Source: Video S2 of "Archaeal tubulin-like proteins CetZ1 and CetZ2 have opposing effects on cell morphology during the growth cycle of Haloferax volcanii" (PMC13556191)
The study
The authors use deletion, overproduction, GTPase-site mutants and fluorescent fusions to ask what CetZ2, an archaeal tubulin-superfamily protein, does in this pleomorphic archaeon at different stages of batch culture, and how it relates to its paralog CetZ1.

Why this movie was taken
To look for short-term movement of CetZ2 in live cells. Wild-type cells overproduce CetZ2 fused to mTurquoise2 (CetZ2-mTq2, shown in blue) from a plasmid with a tryptophan-inducible promoter (probably 0.2 mM L-Trp, as in the related still images). Three panels, left to right, show different cells from cultures sampled at 72 h (early), 96 h (mid) and 120 h (late stationary phase). Cells lie on agarose pads on a 37°C stage, imaged by fluorescence microscopy every 1 min for 30 min (31 frames; printed clock 00:00 to 00:30, read as h:min). H. volcanii has moderate blue autofluorescence. Each panel has a scale bar, but its length is not stated for the movie.

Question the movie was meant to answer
Where is CetZ2-mTq2 in the cells, does its pattern change over 30 min, and does this differ among the three culture ages?

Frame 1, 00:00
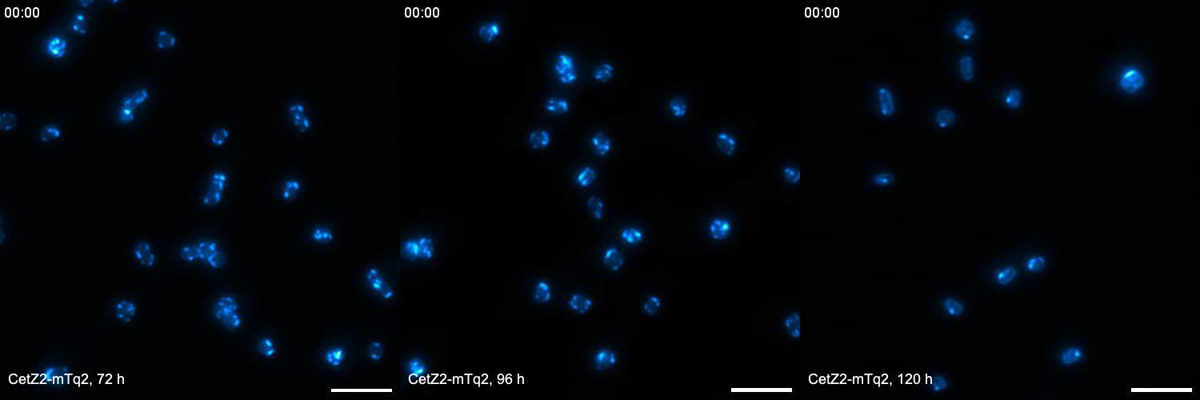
Haloferax volcanii is a salt-loving archaeon whose flexible S-layer envelope lets it shift between plate-like and rod forms. It divides with two FtsZ proteins and also carries CetZ proteins from the same tubulin superfamily. In related proteins, GTP binding promotes assembly into filaments and hydrolysis promotes turnover. In this species, CetZ1 is known to support rod formation and swimming, while CetZ2's role is less clear. Here the cells overproduce CetZ2-mTq2, and the movie asks whether its assemblies move or remodel within minutes as the culture ages.

At the start, CetZ2 is already concentrated in discrete structures. In the 72 h cells it forms several foci and short, sometimes curved patches, mostly along the cell edge with a dim interior, which suggests association with the envelope. The 96 h cells look similar. Many 120 h cells instead show a more even glow with only one or a few bright patches, so CetZ2 may be less assembled there, although autofluorescence probably adds to the glow and few cells are in view. Cells at all ages are mostly compact, with some elongated ones.

One frame cannot separate dynamic filaments from static clusters, and overproduction or the tag could promote clustering. Persistence, exchange or movement of individual patches will help distinguish these.

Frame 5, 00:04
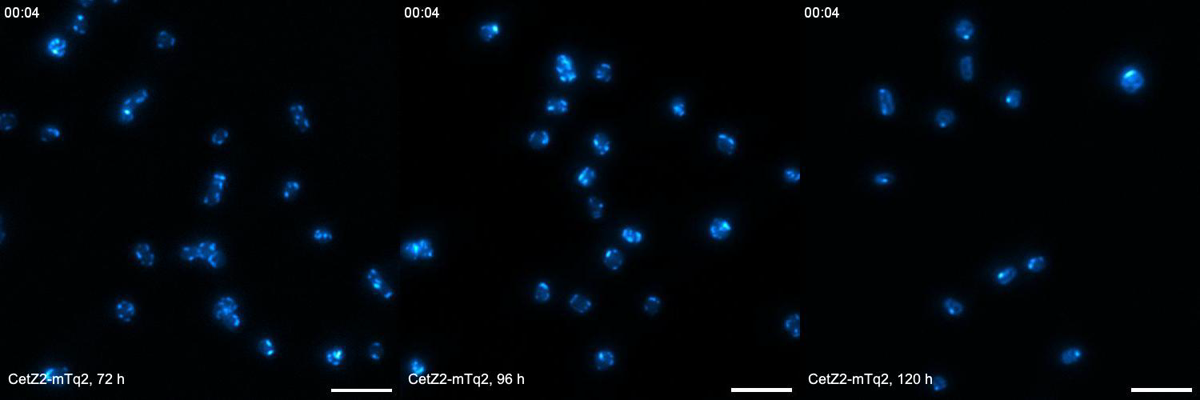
CetZ2 holds its arrangement in the 72 h and 120 h cells over these four minutes, but at 96 h it has already begun to rearrange. In the 72 h cells, individual foci and short patches keep their number, spacing and place: a small round cell keeps the same patches around its edge, and an elongated cell keeps its series of foci. At 120 h the edge bands and single foci also stay put. In one 96 h cell, by contrast, an edge arc separates into a bright patch and a small neighbouring focus, and in a small round cell the foci opposite the bright cap fade, while both cells stay in place.

A freely diffusing protein would cross a cell this small in well under a second, so CetZ2 in these patches is probably held in assemblies, perhaps at the envelope. At 72 h and 120 h those assemblies look anchored, though subunits could still exchange within a patch and overproduction aggregates would look similar. At 96 h they may be slowly moving or gaining and losing subunits; a slight tilt of single cells is the alternative.

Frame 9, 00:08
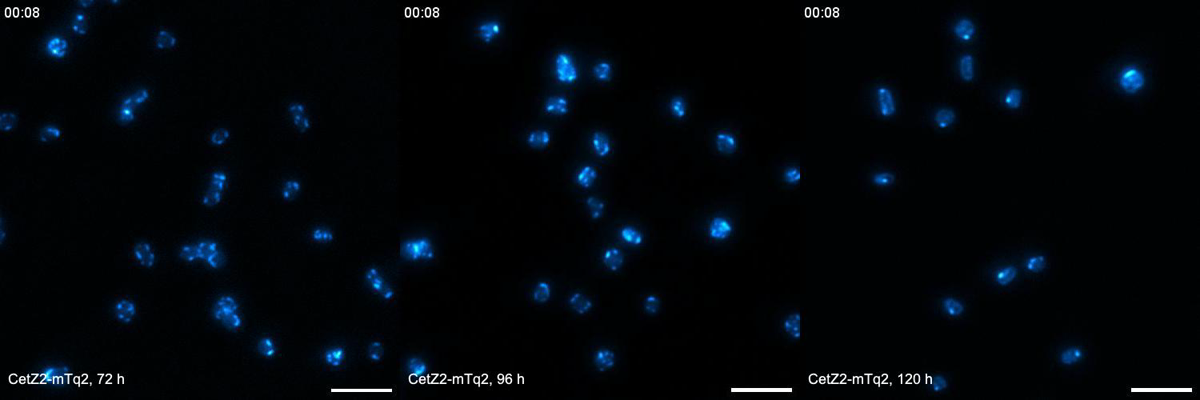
CetZ2 assemblies at 96 h are now clearly rearranging, while the 72 h and 120 h patterns hardly change. In one 96 h cell, the bright edge patch and the neighbouring focus move apart along the edge in opposite directions. In an oval cell, two parallel streaks break up into shorter patches and foci; in another, a patch on one flank and the foci opposite it draw out into two slanted streaks. A small round cell loses the spot beside its bright cap, so the cap stands alone. The cells stay where they are.

The shifts build up from minute to minute, so the motion is slow, perhaps assemblies creeping along the envelope or growing at one end and shrinking at the other. A cell turning flat on the pad would carry neighbouring patches in the same direction, so patches that separate along one edge argue for real movement within the cell. A focus change would blur patches rather than move them apart, and cells at 72 h and 120 h show nothing comparable. Tilt could still contribute in individual cells.

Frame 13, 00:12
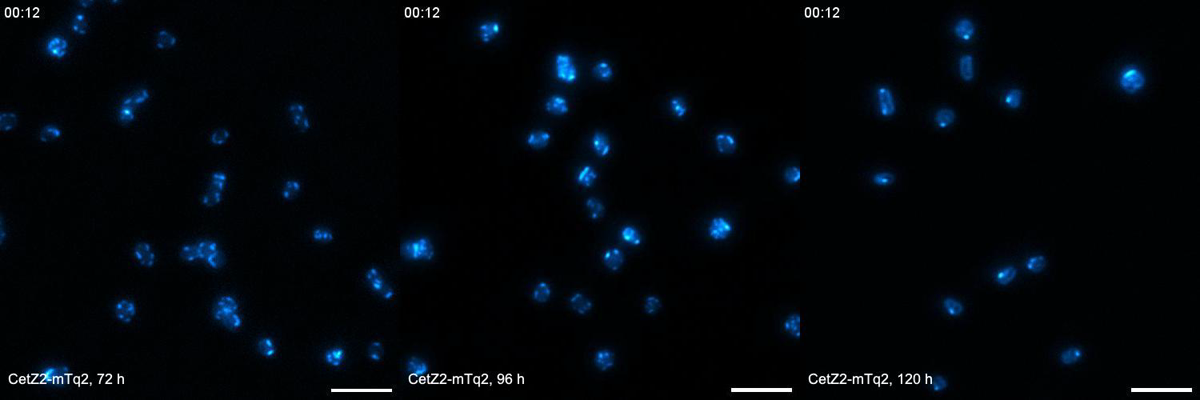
CetZ2 assemblies keep remodelling in the 96 h cells while those at 72 h stay put for another four minutes. In one oval 96 h cell, a compact patch lengthens into a streak along most of one flank, as a growing or extending filament bundle would. A small round cell's single cap breaks into several foci, and a neighbour gains a faint new focus on the edge far from its bright patches. One wide cell loses the patch at one end and looks rounder, so tilting may explain part of that change.

At 72 h, one small cell keeps its broken ring of peripheral patches and an elongated cell keeps the short bars near one end; at 120 h, bright patches and edge bands persist beside the diffuse glow. In E. coli, FtsZ filaments treadmill at about 30 nm per second (PMC9525312), which would carry a patch across a cell of this size in a minute or two. The 96 h changes take several minutes, so CetZ2 assemblies move or turn over far more slowly than that, and at 72 h there is no net movement at all. Exchange within a fixed patch would need photobleaching to test.

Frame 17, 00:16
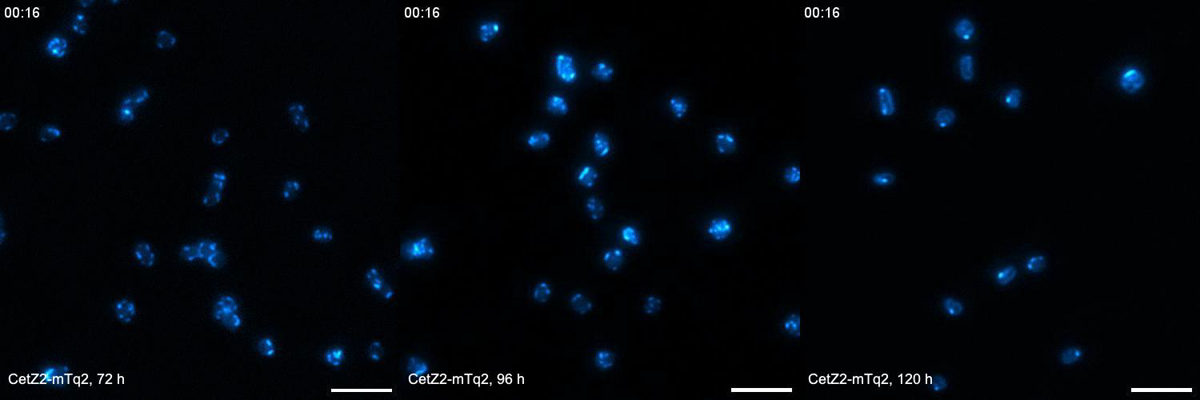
CetZ2 assemblies in the 72 h cells keep their shapes as well as their positions. A hook-shaped patch at the edge of one clustered cell stays bent, and an elongated cell keeps the crossbar near one end. A free liquid-like droplet of protein would be expected to round up, so these persistent bent and bar-like forms fit better with polymer or another solid-like assembly, probably held along the envelope. Such stability does not show that the assemblies are functional, and an overproduction aggregate could also hold its shape.

At 96 h, CetZ2 keeps redistributing. One oval cell now has a bright streak along one flank with only small foci opposite. A second oval cell has its strongest streak on the flank opposite the one that was brightest at the start, while the old patch has broken into weaker foci, so this is a changed pattern and not a return to the first one. In another cell, one edge patch dims as its neighbour brightens, which could mean subunits pass from one assembly to another, although both may exchange with a shared pool instead. At 120 h, the edge bands, single foci and diffuse glow persist without clear change.

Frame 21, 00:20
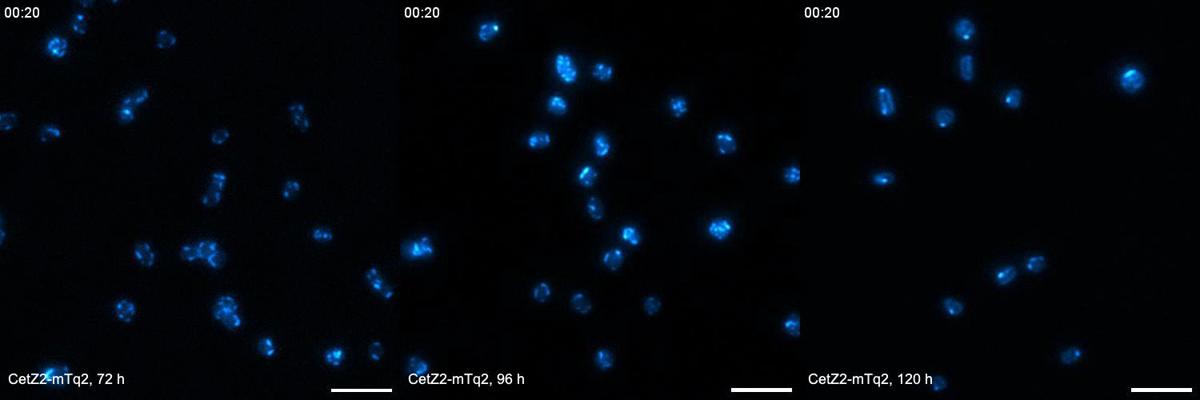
CetZ2 in the 72 h cells still shows no sign of coarsening: after 20 minutes, neighbouring foci in one cell have neither merged nor visibly grown at each other's expense. The short cell keeps its row of foci, a small cell keeps its broken ring, and the clustered cell keeps its bent patch. Either little CetZ2 passes between assemblies, or gain and loss balance at each one. Slow GTP-dependent turnover could explain this, but so could inert clusters.

At 96 h, assemblies go on growing, shrinking and shifting in cells that stay in place. A faint oval cell brightens a short central patch as its edge foci weaken, and in one neighbour an edge streak spreads round the end of the cell. Where a patch can be followed, it creeps the same way for many minutes, but directions differ between cells, as expected of independent movement in each cell. A shared focus drift should change neighbours together. The 120 h cells keep their edge bands, foci and diffuse glow, with no clear exchange between the bright patches and the glow.

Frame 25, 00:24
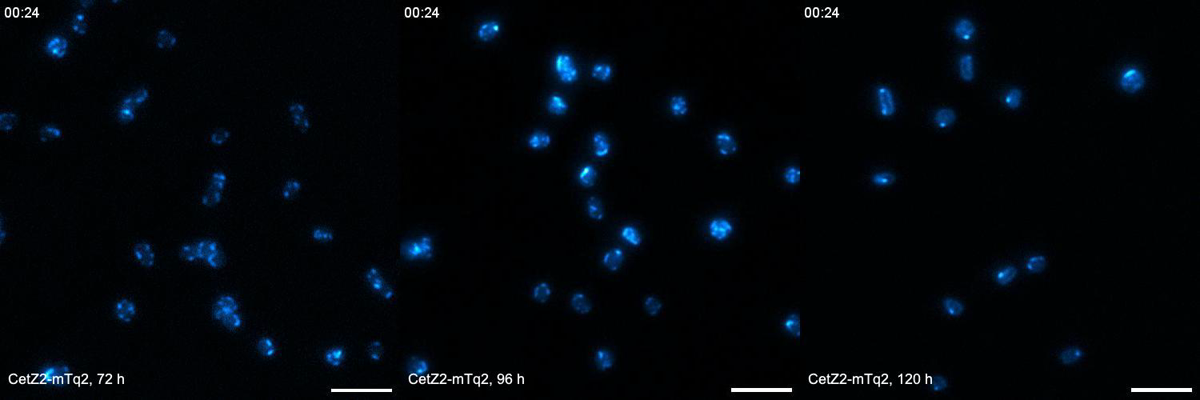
CetZ2 assemblies in the 72 h cells remain locked in place through 24 minutes. The elongated cell keeps its crossbar, the clustered cell keeps its bent edge patch, and small cells keep their peripheral patches, dimmer than at the start, as bleaching would cause. No cell visibly divides at any age, as might be expected in stationary phase, so growth and division are not carrying patches apart.

At 96 h, the largest cell builds up a bright streak along one flank where it had only weaker CetZ2 four minutes earlier, so an assembly can apparently strengthen within minutes. In another cell, two patches on the same edge draw closer, narrowing their spacing by about a quarter, while that cell's outline hardly changes. Both fit CetZ2 moving or adding along the envelope, although tilt could help bring the large cell's streak into view. At 120 h, edge bands and single foci persist against the glow; one end patch and the glow of its own cell have dimmed together, which points to bleaching or uneven lighting more than to disassembly.

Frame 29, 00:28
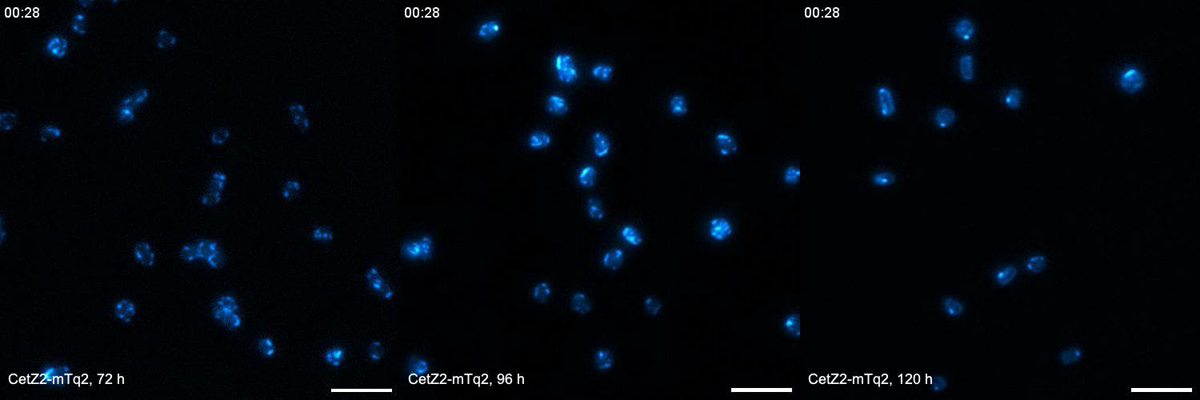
CetZ2 at 96 h continues to rearrange: the two edge patches that were closing on each other in one cell now form a single patch, and a separate patch on the opposite edge brightens. The largest cell keeps and strengthens its new flank streak. Merging suggests that these assemblies can slide or grow into one another along the envelope, although the movie cannot tell whether whole filaments move or subunits are lost at one end and added at the other.

At 72 h nothing comparable happens. A small cell keeps a bright arc along one flank with only faint CetZ2 opposite, and a neighbouring elongated cell keeps its strongest focus towards one end at every minute. In this species, MinD4 is known to oscillate between poles (PMC11621097), and that kind of relay should show up as alternating brightness. No cell at any age shows it, so even the changing 96 h patterns look like slow one-way redistribution. At 120 h, edge bands and foci persist against the glow. Movement is therefore clear only in the 96 h cells and does not simply rise with culture age.

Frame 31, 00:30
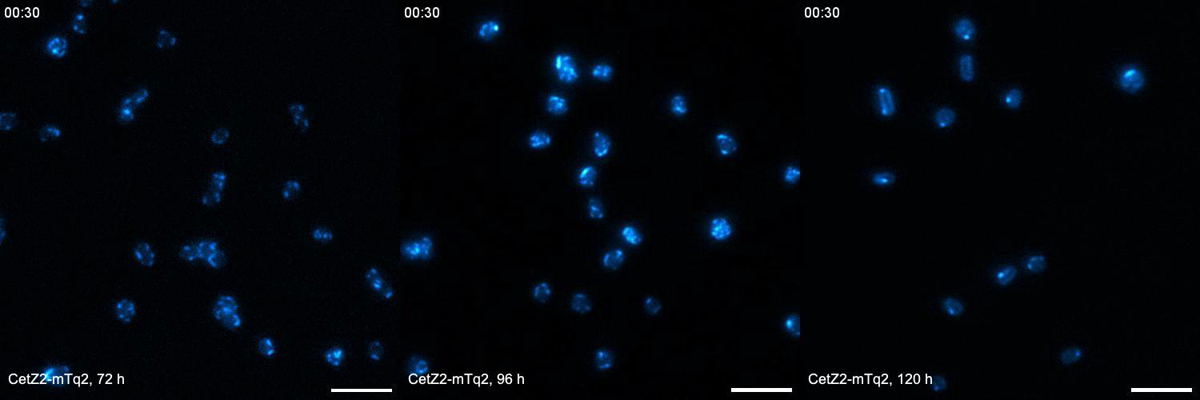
CetZ2 ends the 30 minutes in the arrangement it began with at 72 h and 120 h, but not at 96 h. The 72 h cells are dimmer and grainier, as bleaching would leave them, yet keep the same foci, crossbar and bent patch; the 120 h cells keep their few bright patches or edge bands over a diffuse glow. Most 96 h cells now carry patterns that differ clearly from their starting ones, although the last two minutes add little. Where patches could be followed, their spacing changed by about a third of a cell width in roughly 25 minutes. For a cell a couple of micrometres across, that is below 1 nm per second, far slower than bacterial FtsZ treadmilling.

CetZ2 thus appears anchored at 72 h and 120 h and slowly dynamic at 96 h. In companion movies from the same study, other wild-type 96 h cells rearrange CetZ2 in the same way, whereas the GTPase-site mutant E212A and CetZ2 in cells lacking CetZ1 hold nearly still. The movement therefore probably needs CetZ2's GTPase activity and CetZ1, with subunit turnover along the envelope a likely route. Each age is only one field here.

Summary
CetZ2 belongs to the tubulin superfamily, whose members typically assemble when bound to GTP and turn over after hydrolysis. In these overproducing *H. volcanii* cells, CetZ2-mTq2 was already gathered into assemblies at 00:00: several foci and short patches, mostly along the cell edge, at 72 h and 96 h, but often one or a few patches or edge bands over a diffuse glow at 120 h. At 72 h and 120 h these patterns held to 00:30 apart from changes in brightness that fit bleaching and uneven lighting. At 96 h they rearranged from the first minutes: edge patches moved apart in one cell (00:04 to 00:12), a patch lengthened into a streak in another (00:08 to 00:12), the largest cell gained a flank streak (00:20 to 00:24), and two patches closed and merged (by 00:28). One wide cell looked rounder by 00:12, so tilting may explain part of its change. No cell divided. CetZ2 is probably held near the envelope, fixed at 72 h and 120 h but slowly mobile or turning over at 96 h. The movie cannot show whether the assemblies are filaments.

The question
Largely answered. CetZ2-mTq2 lies mainly in peripheral foci and patches at 72 h and 96 h, and in fewer patches with more diffuse signal in many 120 h cells. Over 30 min its pattern changes clearly in the 96 h cells and hardly at all in the 72 h and 120 h cells: a cell's start and end patterns correlate at about 0.97 at 72 h, 0.99 at 120 h and 0.70 at 96 h. Drift is negligible, and neither turning a cell flat on the pad nor blurring it accounts for the 96 h change. Tilt of single cells is not excluded. No pole-to-pole cycling appears at any age. Each age is one field, so the age difference needs replicate cultures, although other 96 h wild-type cells in the study's companion movies behave the same way. Subunit exchange and movements faster than one minute remain untested.

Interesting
1. At 96 h, patches on one edge separate or merge over about 25 minutes, at under 1 nm per second for a cell a couple of micrometres across. This could be slow treadmilling, sliding or local growth and loss. I am confident of the rearrangement, less of the mechanism. Photobleaching and single-molecule imaging would separate these.

2. In the companion movies, the GTPase-site mutant E212A and CetZ2 in cells lacking CetZ1 stay nearly still at 96 h. CetZ2 movement therefore probably depends on its GTPase activity and on CetZ1. Confidence is fairly high for the difference, moderate for the cause; CetZ1 complementation and a GTPase assay would test it.

3. Assemblies are fixed at 72 h and 120 h but mobile at 96 h, so mobility may be limited to mid-stationary phase, perhaps through changing CetZ1 or GTP levels; the fixed patches could also be less active or aggregated CetZ2. Confidence is low for any cause. CetZ1 immunoblots, GTP measurements and native-level expression across the time course would help.

